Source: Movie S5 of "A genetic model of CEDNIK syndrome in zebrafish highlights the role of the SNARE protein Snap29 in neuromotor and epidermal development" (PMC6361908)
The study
The authors use zebrafish with mutated or depleted snap29 as a model of CEDNIK, a rare human syndrome affecting the nervous system and skin, and examine tissues, nerves, muscles and behaviour. Snap29 acts in membrane fusion inside cells.

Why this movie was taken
It is one condition of a twitching assay, which counts the spontaneous movements that embryos make inside the chorion (the egg envelope). These embryos were injected at the one-cell stage with 200 pg of mRNA encoding zebrafish Snap29 fused to GFP, without morpholino. Other movies show uninjected embryos, snap29 morphants, and morphants given the same mRNA. Here a population of embryos at 26 hours post fertilization lies in one dish, filmed through a stereomicroscope for 1 min. The image is greyscale; no fluorescent marker is displayed. Single panel; no printed clock or scale bar. The file has 1001 frames.

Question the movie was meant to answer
How often do embryos given extra GFP-snap29 mRNA move spontaneously within the chorion?

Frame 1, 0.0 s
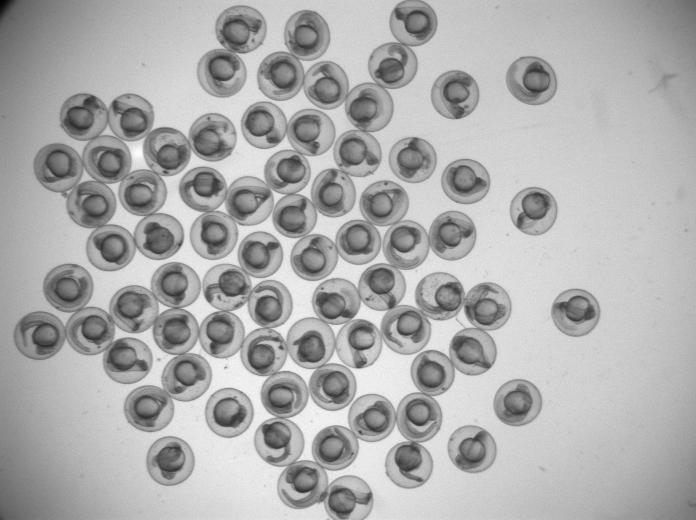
About seventy zebrafish embryos lie in the dish, each sealed in its own chorion, with a trunk and tail curling around a round yolk. At this age the motor system is only starting to work. In other studies, spontaneous coiling begins at about 17 hours, driven by electrically coupled spinal interneurons and motoneurons without needing the brain. Motoneurons release acetylcholine onto trunk muscle, and contraction on one side bends the tail. Network activity then slows to below about 0.1 per second by 26-29 hours [PMC3525839], when chemical synapses increasingly shape the circuit, so long rests between brief coils would be normal.

The experiment asks whether extra Snap29, made from the injected mRNA, alters that output. Snap29 is a SNARE that helps membranes fuse in trafficking and autophagy. Its synaptic role is disputed: some work in neurons has it restraining transmission, other work supporting it [PMC7978312]. Excess could therefore change coiling either way, or have no effect.

Most embryos look stage-appropriate, with a rounded yolk, a denser head and, where the view allows, an extended tail bent to fit the chorion, so the injection has not grossly blocked body formation. One in the lower left part of the crowd shows only a short, dense mass against the yolk and no clear tail, so it may be malformed. Varied postures mostly reflect how embryos lie. A single frame cannot separate a resting curl from an active coil, so this one sets only the starting positions.

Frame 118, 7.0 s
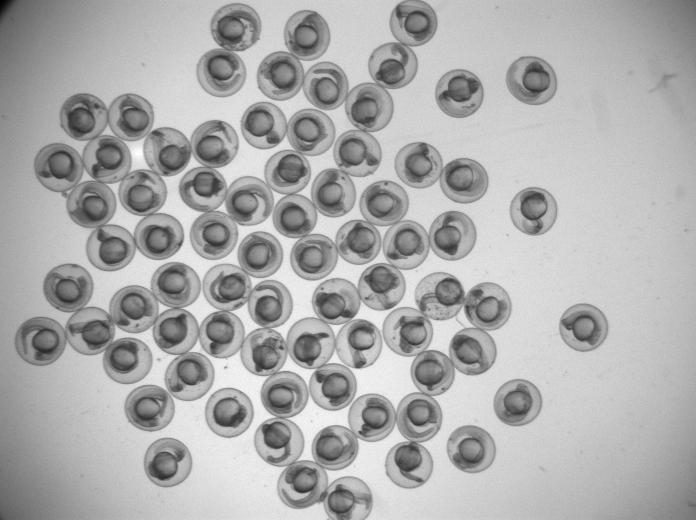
Many embryos are coiling spontaneously, each on its own schedule. Over these seven seconds, a large share of them turn or roll inside a chorion that barely moves, while close neighbours keep the same pose. A jolt to the dish would have moved them together, so each spinal cord is probably firing its own motor bursts, which contract trunk muscle on one side and lever the body against the chorion.

Bursts alternate with rest. The isolated embryo nearest the edge of the group stays still for about a second, changes pose over the next few, then settles. The outermost one reorients after about two seconds, and its chorion then shifts, probably pushed by its movements. Another near the middle of the group changes pose repeatedly.

Embryos given this mRNA therefore have working motor output from nerve to muscle. Whether the extra Snap29 alters the coiling rate needs the uninjected comparison, and changed poses between sampled moments may hide several coils.

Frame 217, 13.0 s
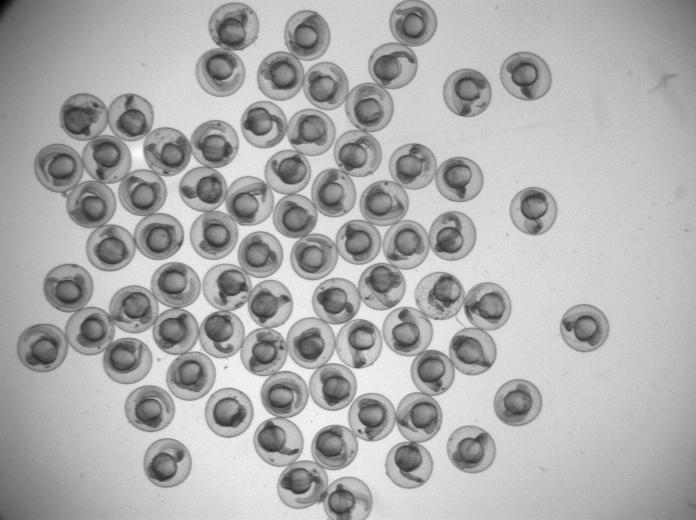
Individual embryos alternate brief motor bursts with seconds of rest, so their poses change in steps. The isolated embryo beyond the upper edge of the group holds one pose until 9 s, has turned over by 10 s, then keeps the new orientation to 13 s. Its nearest neighbour, still well clear of it, turns within about half a second of it, and the two chorions then drift toward each other. Another at the right margin rests until 10 s, reorients by 11 s and stays there. A burst probably contracts trunk muscle for under a second, and the relaxed body then lies where the coil left it.

The two embryos farthest out on the right show no clear turn over these six seconds, while about four in five of the whole population move at different moments. This fits separate spinal rhythms with long quiet gaps. The near-simultaneous turn of the separated pair shows that two coils can coincide without contact, so coincidence alone is weak evidence that one embryo set off another.

The extra Snap29 has evidently not blocked repeated nerve-to-muscle signalling, which in other work depends on the related SNARE Snap25: lowering Snap25 in zebrafish embryos nearly stops these twitches [PMC3581580]. A subtler change in burst frequency remains possible.

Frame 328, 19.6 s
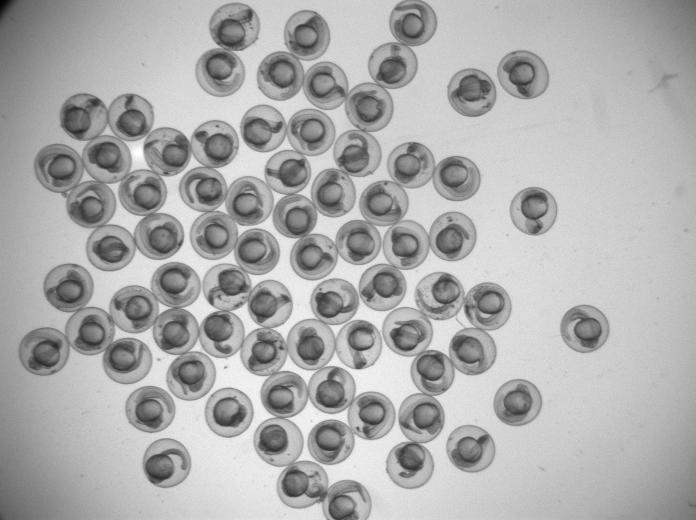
Embryos keep coiling at very different rates. One in the lower middle of the group finishes a bout by about 14 s, rests, then coils again between 17 and 18 s, while a touching neighbour with its tail extended holds one pose throughout. Another, at the lower right with its tail pointing away from the crowd, rests until 19 s before turning. The outermost embryo, quiet in the last interval, has turned by about 15 s, so its stillness was a rest rather than paralysis.

One embryo bends at about 17 s, is back in its earlier pose by 17.6 s, lies still for more than a second and a half, and rolls over from 19.3 s. The first movement is a coil that relaxed without turning the body; the second is a separate burst. In other work, closely paired coils appear around 24 hours as glutamatergic synapses join the electrically coupled circuit, but a pair lasts only about a second [PMC8492062], so this gap is too long for one double coil.

Spinal maturation, chance timing or uneven inheritance of injected mRNA could each explain the spread, so extra Snap29 need not be the cause.

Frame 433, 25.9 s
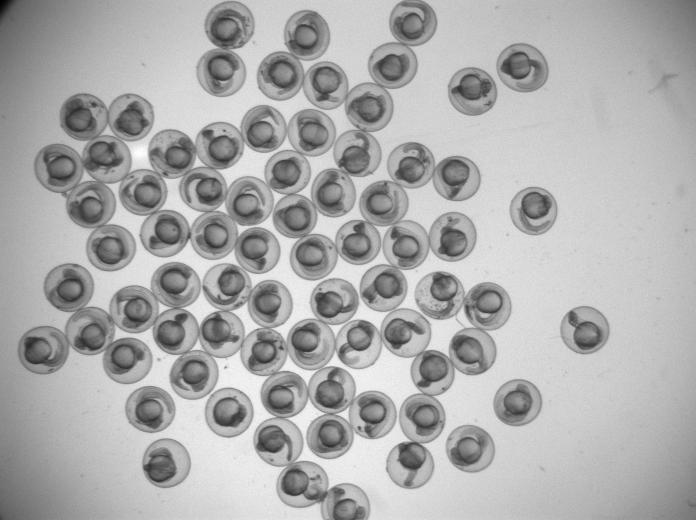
Motor drive continues to arise separately in each embryo, and this interval weakens the idea that jostling triggers many of the coils. One embryo in the lower middle of the crowd reorients in a single bout lasting until about 21 s and then rests, yet the neighbour lying against its chorion stays still throughout. Meanwhile the outermost embryo, with nothing near it, rests until 21.7 s, has turned by 22.8 s and then holds. Another loner below the group keeps its tail arched until 24.9 s and has rolled by 25.9 s.

The pose changes within one bout probably include the coil itself and the slower relaxation that follows, so they should not be counted as separate coils. About seven in ten embryos begin at least one bout in these six seconds and none begins more than two, as expected for sparse coiling at this age. Variation between embryos could reflect spinal excitability, slight age differences or uneven mRNA dose. Extra Snap29 therefore produces neither obvious silence nor uniform hyperactivity here, though only counts against controls can reveal a modest shift.

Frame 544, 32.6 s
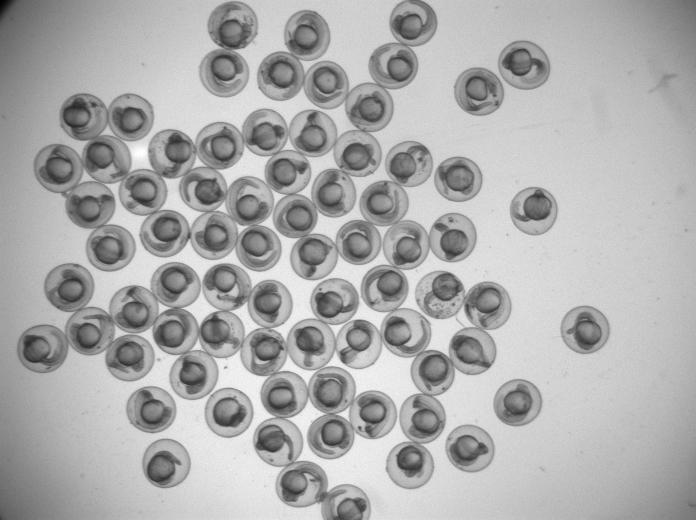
The spinal motor circuits keep rearming after long quiet gaps. The outermost embryo held its 22.8 s pose until 31.5 s and was turning by 32.6 s. With its earlier turns beginning near 2.5, 14 and 22 s, its bursts come about 9 to 11 s apart, a fairly steady slow rhythm in an animal touching no other. In other work, early coiling is paced by spinal interneurons whose persistent sodium current drives inherent bursting [PMC3525839], so such gaps probably reflect a slow pacemaker rather than failed transmission.

Timing still differs between embryos. One in the lower right of the crowd turned by 27.0 s, rested with its tail arched, then turned again by 31.5 s. A restless one in the lower middle turned by 27.0 s, shifted by 29.3 s and was back near its former pose by 30.4 s, while a neighbour touching it kept still.

Several embryos changed pose by 32.6 s, but others did not, so chance overlap is likelier than a shared jolt. Extra Snap29 still permits repeated coiling.

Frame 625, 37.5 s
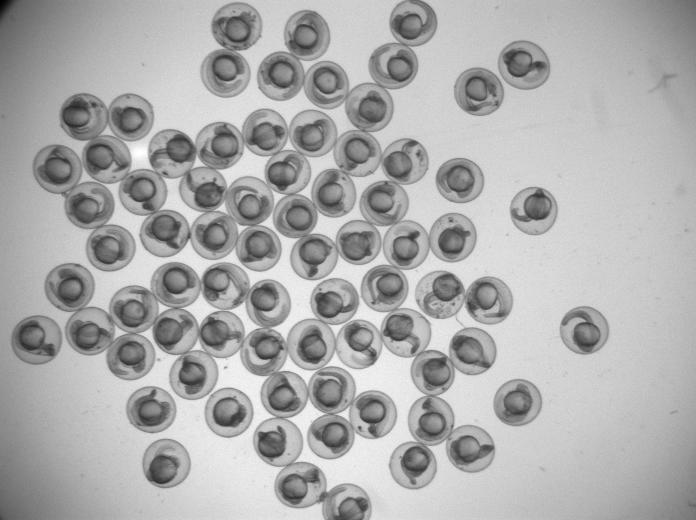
Spontaneous motor bursts continue, and this interval shows both their force and some local clustering. The embryo at the far left edge rests until 34.2 s, but by 35.1 s it has turned and its chorion has moved slightly away from its neighbour, so trunk contraction probably pushed the whole envelope.

The outermost embryo finishes a single coil by about 33.3 s, then rests to 37.5 s.

Two touching embryos in the lower right of the crowd coil one after the other: the first begins at about 35.8 s, and the second, still until then, follows roughly half a second later. Contact could have triggered the second, although chance is possible, and nearby embryos resting against them stay still.

One embryo with granular material in its chorion makes a brief twitch at 35-36 s and returns almost exactly to its earlier pose. Its spinal cord and muscle therefore work, and start and end poses alone would have scored it as silent.

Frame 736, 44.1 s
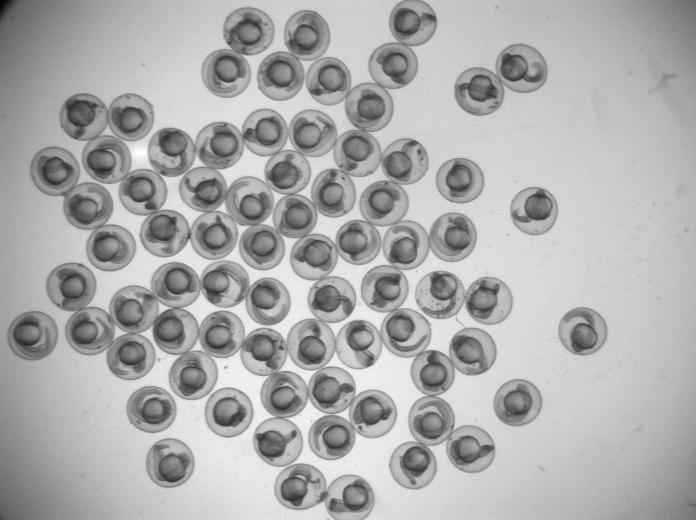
Motor bursts now come in short runs as well as singly, with rests between. Two embryos in the middle of the crowd move almost continuously from about 41 to 43 s, whereas the lone embryo below the group turns once, between 37 and 38.5 s, and then keeps its new pose until 44.1 s. The outermost one rests until 40.5 s, coils and within a second lies near its starting arch, so start and end poses alone would have missed its activity.

The pair at the upper right coil in close succession: the outer one first, at about 37.6 s, and the inner one about half a second later. Both then stay still. In other work, Rohon-Beard and trigeminal sensory neurons can already trigger touch-evoked coils at this age, so the first may have prompted the second, but these two also turned within half a second of each other before their chorions met, so chance is a fair alternative.

The isolated embryo right of the crowd holds its pose throughout. Injected Snap29 may vary between embryos and was not displayed here, so neither its long rest nor the others' runs can be tied to dose.

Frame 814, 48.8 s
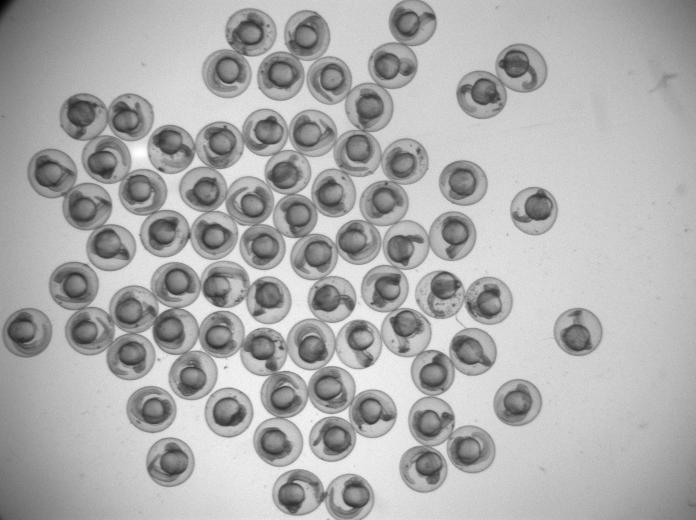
Spinal circuits keep firing in staggered, brief bursts. In the lower part of the crowd, one embryo turns by 46.5 s, a second is mid-turn then and has rolled over by 47.3 s, and a third, at rest until 47.3 s, has its tail swung across its yolk at 48.0 s and is curled again by 48.8 s. The swing and return fit a single bout followed by muscle relaxation, probably as acetylcholinesterase clears the transmitter. Two embryos among them hold their poses throughout.

The pair at the upper right do not coil together this time: the inner one moves at about 44.5-45.4 s and its partner only from 46.3 s, after the inner has settled. A lag that long is hard to explain as a direct touch reflex, so contact gains no support here. The outermost embryo, with no neighbour, makes one coil between 47.6 and 48.5 s, so contact is not required.

The isolated embryo right of the crowd has now rested for about 14 s. With extra Snap29 mRNA, output remains active but uneven.

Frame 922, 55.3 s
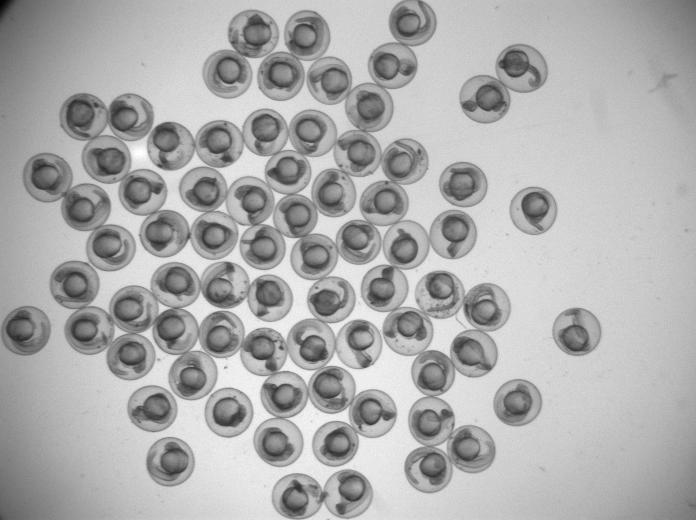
Spontaneous coiling stays active and staggered, and long silence again proves to be rest. The lone embryo just right of the crowd, quiet for more than 14 s, makes one coil between about 49.4 and 50.5 s and then holds, while the outermost embryo keeps one pose throughout.

An embryo among granular material, quiet until 52.1 s, has turned by about 53.5 s, with the granules redistributed around it afterwards, so the moving body stirs the fluid inside its chorion.

Contact gives mixed evidence. Two touching embryos in the lower middle both reorient by 53.2 s, yet in the upper-right pair the inner one turns by 52.1 s without its partner responding. In the bottom pair, the right embryo turns by 53.2 s and the left only by 55.3 s. Touch may recruit a neighbour whose circuit is near threshold, but probably does not pace the group.

Extra Snap29 mRNA still leaves repeated motor output intact.

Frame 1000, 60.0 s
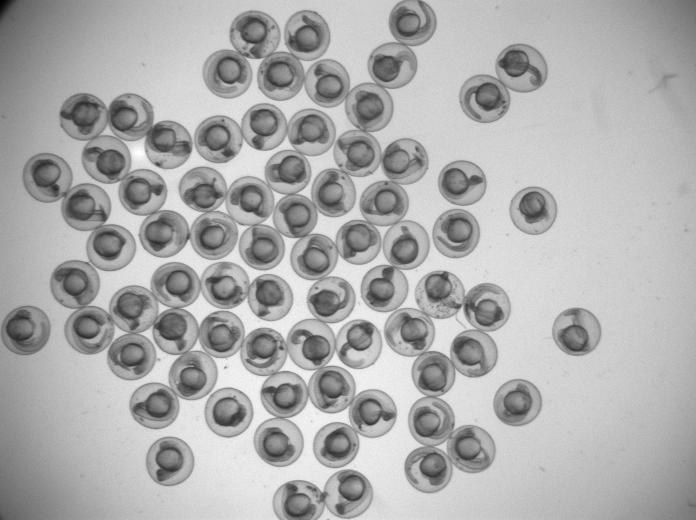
The spinal motor circuits are still firing independent bursts as the minute ends. One embryo in the upper middle of the crowd rests until 56.1 s, has turned by 56.9 s and changes pose in most samples until 59.2 s, so it probably fired a run of coils. Another, lower down, keeps its tail extended until 57.7 s, has turned by 58.4 s and then rests in a new pose. Nearby embryos hold still, including one with its tail arched over its yolk.

In the upper-right pair, the inner embryo makes one coil at about 56.6-57.2 s without a response from its partner, further weakening contact as a pacemaker. The outermost embryo has now rested for more than 11 s, slightly longer than any of its earlier gaps between coils, so its next burst may simply be due.

Extra Snap29, if made, is compatible with sustained motor output. In other work Snap29 lacks a membrane anchor and acts through partner SNAREs, so limited partners might buffer an excess. Only counts against uninjected siblings can show a modest shift.

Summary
At 26 hours, a zebrafish embryo's spinal cord generates spontaneous coils. In other work, interneurons drive motoneurons, whose acetylcholine contracts trunk muscle on one side, and the body then relaxes. Here, 72 of 74 embryos given GFP-snap29 mRNA moved at least three times in the minute, in bouts of about a second separated by rests of typically 4 to 9 s from one start to the next. The bouts are staggered, and touching neighbours coincide little or no more often than expected by chance, so neither a jolted dish nor contact paces them. The outermost embryo, touching no other, began coils near 2.5, 14, 22, 32, 40.5 and 47.6 s, then rested to 60 s. The lone embryo just right of the crowd was quiet for more than 14 s before turning at 49.4 s, so long silence need not mean paralysis. Some bouts return the body to its earlier pose; others roll it over, and a few embryos move in runs, including at 41–43 and 56–59 s. Bout starts stay near 100 per 10 s across the dish, so nerve-to-muscle output neither built up nor fatigued.

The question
Largely answered for this dish. Counted automatically at about eight images per second, the embryos made 8.3 bouts each in the minute (SD 3.1, median 8, range 0–16), or about one every seven seconds. The study's movie of uninjected embryos, counted the same way, gives 7.7 (SD 2.7, 69 embryos). The difference is not significant (P about 0.2), so the extra mRNA did not clearly change the rate. The same count separates the snap29 morphants, at about 12 per minute, and puts morphants given this mRNA at 7.6, so it can detect a real change. Limits: each condition is one movie, a run counts as one bout, a push from a neighbour may occasionally count, and GFP-Snap29 was not displayed, so the amount of protein is unknown. By contrast, extra Snap25, made from mRNA, makes zebrafish embryos hyperactive in other work [PMC3581580], so Snap29 does not appear to act here as a simple substitute.

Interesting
1. Two embryos never move in the minute. The one in the lower left part of the crowd shows a short, dense mass and no clear tail, so it is probably malformed. The other, at the lower right edge, has an apparently normal curled body and may be resting, older or impaired. No embryo in the uninjected movie was silent, but the morphant dish given the mRNA also has two, too few to blame on the injection. Staging and a touch test would separate these.

2. The upper-right pair starts apart, turns within half a second of each other at about 9.5 s, then drifts together until nearly touching by 19.6 s. Coils probably moved the chorions (moderate confidence; drift is possible). Their later bouts sometimes follow closely, perhaps through touch-evoked coiling, but often do not, and the first coincidence came without contact. Isolated wells, or silencing Rohon-Beard and trigeminal neurons, would test this.

3. Moving embryos range from 3 to 16 bouts. Uninjected embryos spread almost as widely, so the circuit's age or excitability is a likelier cause than uneven Snap29 dose (moderate confidence). Filming followed by GFP measurement in the same embryos, with a GFP-only mRNA control, could test dose; faster, closer filming would separate single from double coils.

